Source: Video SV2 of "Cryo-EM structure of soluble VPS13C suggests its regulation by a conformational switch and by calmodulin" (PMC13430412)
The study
The authors examine the structure and regulation of human VPS13C, a very large rod-like, bridge-like lipid transfer protein linked to Parkinson's disease. Earlier work placed it at contacts between the endoplasmic reticulum and late endosomes/lysosomes. Alongside structural and biochemical work, they test in living cells what affects where VPS13C is found.

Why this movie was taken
It is a companion to movies in which cytosolic calcium is raised with thapsigargin in the same cell type. Here the cells instead receive LLOMe, a compound that damages lysosome membranes. RPE-1 cells (human) stably express full-length VPS13C tagged with mStayGold (green), the only marker shown. Single panel, live spinning-disk confocal imaging at 37 °C. One frame per minute, 35 frames; the printed clock runs from 00:00 to 00:34 (read as hours:minutes). 1 mM LLOMe was added after the first frame, so only that frame is before treatment. Scale bar 10 µm.

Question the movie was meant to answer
Does the amount or distribution of VPS13C signal in the cell change after LLOMe is added, and if so, when and where?

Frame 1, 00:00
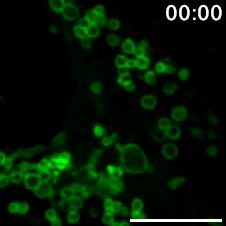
VPS13C is a rod-like protein with a lipid-carrying groove, thought to let lipids flow between two membranes it bridges. In earlier work it binds VAP proteins on the endoplasmic reticulum at one site and Rab7 on late endosomes and lysosomes at another, so its position shows where such bridges can form. LLOMe will test this arrangement: lysosomal cathepsin C converts it into membrane-disrupting polymers, which make lysosomes leak protons and calcium and call in repair machinery. Extra lipid delivered by bridge proteins could plausibly help reseal them.

Before treatment, VPS13C is already concentrated on organelles. It outlines many rounded compartments about 1–2 µm across, plus one near 3 µm, as rims around darker interiors. Between them lies only a very faint haze that stops at the nucleus, as a small cytosolic pool would; its true size is uncertain because it sits close to the display's black level. The compartments are probably late endosomes or lysosomes, some enlarged, but no second marker excludes lipid droplets, another reported VPS13C site. Labelling is uneven: crowded clusters carry the strongest signal, partly because adjoining rims overlap, whereas isolated vesicles are dimmer. Any response must therefore be judged against this substantial starting occupancy, as gain, loss or redistribution.

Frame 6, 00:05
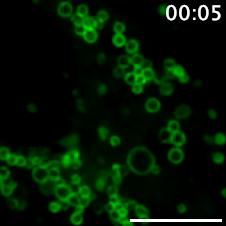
The VPS13C-bearing organelles change shape within five minutes of LLOMe, but VPS13C itself stays on them: its total signal in this optical section stays within a few per cent of the starting value. Elongated profiles among the crowded organelles give way over the first two or three minutes to mostly separate, round rims. The roughly 3 µm compartment more gradually loses its drawn-out, teardrop outline and becomes nearly circular, without obvious enlargement.

Rounding suggests that the membranes are under less pulling force from motors or tubules, or that water entry has raised internal pressure. Either could follow early lysosomal injury, although this marker does not report membrane leakage, and normal remodelling could contribute.

VPS13C rims brighten on several isolated vesicles, while the brightest crowded cluster fades as its members spread apart. The largest compartment's rim dims at four to five minutes as haze inside it clears, which suggests that the section now cuts nearer its middle. Such opposite, local changes could reflect less overlap and shifts in focus, so they are weak evidence for recruitment. The faint cytosolic haze does not clearly strengthen, which argues against substantial detachment.

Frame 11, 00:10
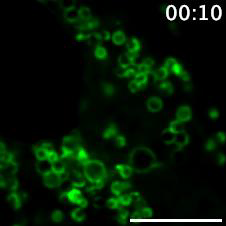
VPS13C now shifts from even coats to patchy ones. Most organelles carry complete rims until about seven minutes; then gaps open, and by ten minutes many vesicles keep VPS13C only as crescents or bright caps. In the small group beside the largest compartment, some rims open into thin arcs and the lowest one fades almost completely between eight and ten minutes. Meanwhile dense VPS13C patches grow within the crowded clusters, while the total signal in this section slips by just under a tenth, so the change is redistribution with a slight loss from view, not a gain. The faint cytosolic haze persists and is, if anything, slightly stronger, so a little release cannot be excluded.

VPS13C may be collecting where damaged membrane faces the ER or a neighbouring organelle, since ER–lysosome contacts expand after LLOMe in other work [PMC13328759]. Alternatively, it may be leaving parts of the membrane, or the vesicles may be flattening and stacking; without ER or damage markers these cannot be separated, and tilt or focus could account for individual losses. A roughly 2 µm compartment gradually emerges in the lower cluster, through swelling, fusion or movement into focus.

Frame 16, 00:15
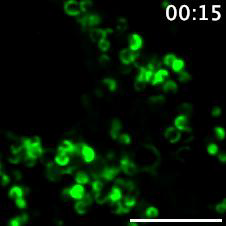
VPS13C now builds up strongly on a subset of organelles while the faint cytosolic haze drains away. From about 12–13 minutes, caps present at ten minutes thicken into bright crescents or nearly solid bodies. One cap in the lower cluster becomes an intense ovoid about 1.5 µm long, and similar brightening appears in the upper cluster and on isolated vesicles at the cell's edge, so overlap alone is an unlikely cause.

The haze holds until 12 minutes and then drops to about a third of its strength by 15, in step with the brightening. This fits VPS13C moving from cytosol to organelles, as LLOMe causes in other cells [PMC12081312], although focus could contribute and the display exaggerates loss of so faint a signal.

The response is selective, and the gain is local: the largest compartment's rim fades to a faint arc, many neighbours stay dim, and the section's total signal falls to about three-quarters of its starting value by 14 minutes. Selectivity could reflect differences in damage, Rab7 or ER contact, and protein leaving the fading membranes may also feed the bright ones. Filled shapes could be dense coats seen at an angle, or collapsed, tightly stacked vesicles.

Several plain rims, including the recently emerged 2 µm compartment, vanish together between 11 and 12 minutes, suggesting a focus shift or movement rather than release.

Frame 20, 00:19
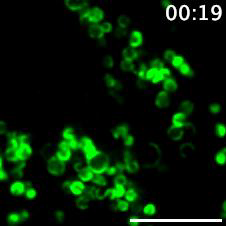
VPS13C recruitment spreads to more organelles instead of reversing, and the last of the cytosolic haze disappears. The section's total signal climbs from about four-fifths to nine-tenths of its starting value while the haze between organelles becomes almost undetectable by 19 minutes, which supports transfer from the cytosol. So faint a pool probably cannot supply all the gain seen here, and organelles outside the section may contribute.

Beside the upper cluster, a vesicle that was dim at 15 minutes becomes nearly as bright as its neighbour by 17, and several faint outlines near the cell's upper edge also strengthen. This staggered onset suggests each organelle crosses its own threshold, perhaps of membrane damage or tension, or Rab7 availability, none of which is marked here. The repair lipid PI4P is a less likely trigger, because in other cells VPS13C is recruited without it [PMC13328759].

Some filled shapes now look more like dense coats than collapsed vesicles: one solid body in the lower cluster resolves into a thick rim around a dimmer interior by 19 minutes. VPS13C also marks a compartment of about 2.3 µm that emerges at 17 minutes and brightens against its intensely labelled neighbour, and a second, paler one nearby. Swelling, fusion or entry into focus could explain both.

The largest compartment's rim briefly looks almost complete again around 18 minutes, so its earlier fading was probably partly focus. It stays dim, however, so labelling remains selective.

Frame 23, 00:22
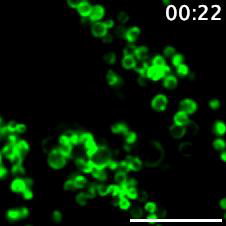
VPS13C coating now evens out: organelles that lagged catch up, while some of the earliest and brightest stop gaining. Below the upper cluster, a dim, hazy vesicle resolves into a ring by 20 minutes and by 22 carries a strong, nearly complete rim about 1.8 µm across; its paler neighbour brightens too. Two weak outlines to the cluster's left also become continuous rims. Sharper focus explains part of this, but the rise lasts several frames in vesicles at different sites, which fits continuing recruitment.

Closed rims suggest VPS13C can spread from its first patches around much of the membrane, perhaps as Rab7 or ER contact becomes more extensive.

One intense vesicle in the lower cluster breaks into weaker patches, and the 2.3 µm compartment's rim dims by 22 minutes while its neighbour stays bright. Tilt or movement could cause both, so they are poor evidence for release after repair. The largest compartment remains a faint arc, so selectivity persists.

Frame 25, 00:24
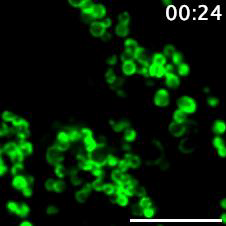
VPS13C keeps accumulating while the organelles rearrange, with no sign yet of a plateau. Its total signal in this section rises by nearly a tenth between 22 and 24 minutes and now stands above the pre-treatment level. Part of that gain comes from the left-hand mass, where coated organelles are shifting into view, but the upper cluster brightens too, even as its densest mass loosens into separate coated vesicles. A pale pair at the lower cluster's edge appears to move about 2 µm outward, suggesting that motor-driven transport continues despite the damage.

Below the upper cluster, the once-lagging vesicle becomes more strongly labelled on one side, consistent with late recruitment. Its round neighbour turns from a ring into a filled ovoid of similar size, as expected if the optical section now cuts nearer the top of a coated shell; this favours dense coats over collapse.

The roughly 2 µm compartment on the lower cluster's left loses signal and its outline opens, while a small coated vesicle appears against it at 23 minutes and lengthens by 24. Docking, budding or entry into focus could explain that vesicle, and tilt the fading, so neither establishes release or repair. The largest compartment remains faint.

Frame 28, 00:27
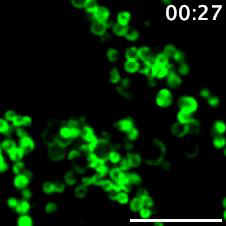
VPS13C is still being loaded onto organelles nearly half an hour after LLOMe, and the section's total signal is now about a quarter above its starting value. A pale vesicle just above the lower cluster brightens in steps until it outshines its neighbour, which was already coated. The weaker vesicle beneath the intense ovoid gains a bright coat where the two touch, and a dim one near the cell's upper edge becomes a strong ring by 25 minutes. These gains persist over two or three frames at separate sites, favouring late recruitment, although entry into focus may help.

Vesicles on the upper cluster's outer side dim together, more as a group drifting out of focus would than as individual organelles shedding VPS13C after repair.

In the lower cluster, VPS13C outlines winding, elongated profiles, plainest from 25 minutes. They could be membrane tubules, which damaged lysosomes form in other work [PMC12459091], or flattened rims of vesicles pressed together. The largest compartment still carries only an arc, but at 27 minutes that arc is clearly brighter than in the preceding minutes.

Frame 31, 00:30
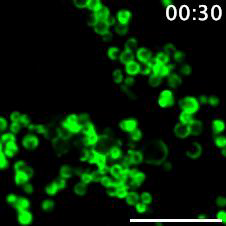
VPS13C stays on its organelles through thirty minutes, and a few still gain it. Beside the largest compartment, a vesicle about 1.6 µm across goes from a barely visible crescent to a clear C-shaped coat in steady steps, and a dim one on the upper cluster's outer side becomes a bright crescent. The largest compartment also shows more of its thin rim at 30 minutes, so a shared shift of focus may contribute there, and it remains weakly labelled.

Coated organelles keep moving. One travels about 1 µm to meet the upper cluster, while a roughly 1.7 µm vesicle separates from the left-hand mass between 29 and 30 minutes with its coat intact. VPS13C contacts therefore probably do not lock organelles in place, perhaps because the ER moves with them.

The winding profiles in the lower cluster now largely resolve into adjoining rings, favouring pressed-together vesicles over the tubules I suggested. To their left, the pale 2 µm compartment fades further; release or loss of focus could explain it.

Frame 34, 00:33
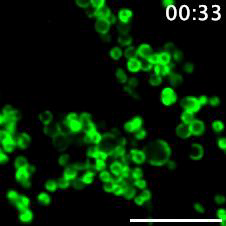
VPS13C labelling returns to the largest compartment, which had a complete rim before LLOMe, lost much of it in the first ten minutes or so and stayed faint until recently. Its arc brightens at each minute to become a nearly complete rim by 33 minutes, slightly brighter than at the start. The pale vesicle below the upper cluster likewise changes from a faint outline to a strong ring about 1.6 µm across. Late recruitment fits both, so the earlier selectivity may partly have been a difference in timing. However, haze inside the largest compartment, present at the start and absent during the faint period, has come back with the rim. The optical section probably cuts its shell differently again, which could account for much of both its loss and its gain.

Left of the lower cluster, pale rings reappear by 32 minutes near where the 2 µm compartment had faded, weakening the case for VPS13C release there. Near the upper cluster, a C-shaped coat closes into a ring, through tilt or spreading of VPS13C.

With coats retained and the cytosolic haze still absent, the frames show no general release. If repair is under way, it has not visibly ended VPS13C's association with these organelles.

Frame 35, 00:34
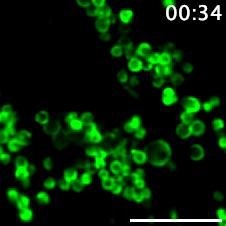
VPS13C remains on its organelles to the end of the movie while they keep rearranging, and its total signal has nearly levelled off over the last few minutes. The largest compartment keeps its nearly complete rim, now slightly brighter, so its late gain is not a single-frame flicker, although its interior haze still leaves a focus effect possible. Left of the lower cluster, one pale ring sharpens while a wider, faint one stays against it, so weakly coated membranes persist there. A dim vesicle nearby appears to move almost 2 µm outward, probably by motor transport.

The vesicle that left the left-hand mass at 30 minutes now appears as a hooked profile pressed against it again, so that separation was temporary. A ring in the upper cluster reopens into a crescent, making tilt likelier than lasting VPS13C spread for such closures.

Overall, VPS13C began on these organelles, became patchy by ten minutes, then built up unevenly from about 12–13 minutes as the cytosolic haze vanished. The section ends with roughly 40% more signal than it began with, part of it carried in by organelles moving into view. The cytosol is the likeliest source, but whether the added protein aids repair remains unresolved with this marker alone.

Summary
VPS13C is thought to bridge the ER and late endosomes or lysosomes, binding VAP on one side and Rab7 on the other, so that lipid can flow between them. Before LLOMe (00:00), it already coats many rounded organelles, with a very faint haze in the cytosol that is excluded from the nucleus. By 00:05 elongated or teardrop-shaped organelles have rounded up, probably an early effect of membrane injury, without a clear overall change in VPS13C. Between about 00:07 and 00:10 many coats open into crescents and caps, although focus contributes. From about 00:12–00:13 VPS13C accumulates strongly on a subset of organelles, and over the same minutes the cytosolic haze fades, becoming almost undetectable by about 00:19. Laggards gain VPS13C through 00:22–00:30, and the signal levels off only after about 00:31. The largest compartment loses most of its rim early and regains it at 00:27–00:34, probably in part through focus. Labelled organelles keep moving and regrouping, and no general release occurs. The sequence fits cytosolic VPS13C being drawn onto damaged lysosomes, as reported in other cells, where it also persists for at least 30 minutes in RPE1 cells [PMC12081312]. Lipid delivery and repair, reported elsewhere [PMC13328759], are not visible here.

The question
Yes, with limits: both amount and distribution on organelles change. Distribution changes first, becoming patchy by 00:10. Total signal in this section dips to about three-quarters of its starting value by 00:14, as many rims fade, even while selected organelles brighten. It is back at the starting level by about 00:21 and roughly 40% above it by 00:33, or about a third above if the left-hand mass, partly carried into view, is left out. The brightest coats reach the display's limit, so their gain is underestimated. Compare 00:00 with 00:14, 00:21 and 00:33. The gain falls on organelles already of the labelled type, in clusters and at the cell's edge, and starts at different times on different organelles. Total cellular VPS13C cannot be judged from one optical section, and individual losses and gains are confounded by focus. In the companion thapsigargin movie of the same cell type, neither the organelle signal nor the cytosolic haze changes clearly over six minutes and 72 exposures. That makes simple bleaching a poor explanation for the lost haze, although exposure settings may differ. Without a vehicle control of equal length, a damage marker or replicate cells, attributing the change to LLOMe remains probable, not proven.

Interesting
1. The cytosolic haze vanishes over the same minutes that bright coats build up. This suggests recruitment from the cytosol rather than only reshuffling between organelles. I am moderately sure: the haze lies near the display's black level, and focus may exaggerate its loss. Whole-cell volumetric imaging with raw intensities, beside a vehicle control, would test whether haze lost equals coat gained.

2. Organelles acquire VPS13C at different times. Damage, membrane tension, Rab7 density or ER contact may set a threshold for each. I am moderately sure of the staggering, but not of a size effect, because the largest compartment's loss and return follow signs of a focus change. Volumetric imaging with galectin-3, Rab7 and ER markers would test it.

3. Rounding by 00:05 precedes strong VPS13C accumulation by several minutes. Early swelling or loss of motor pulling may come before the recruitment signal; in other cells stretched lysosomes bind VPS13C before they leak [PMC13328759]. I am fairly sure of the order, but not of cause. A lumenal pH or leakage reporter, a membrane-tension probe and cathepsin C inhibition would test the link.

4. VPS13C often forms crescents or caps, some where vesicles touch. These could be restricted ER contacts or bridges between neighbouring organelles. Confidence is low to moderate, because tilt also makes crescents. Two-colour super-resolution imaging with an ER marker, correlative electron microscopy, and a VPS13C mutant unable to bind VAP would distinguish these.

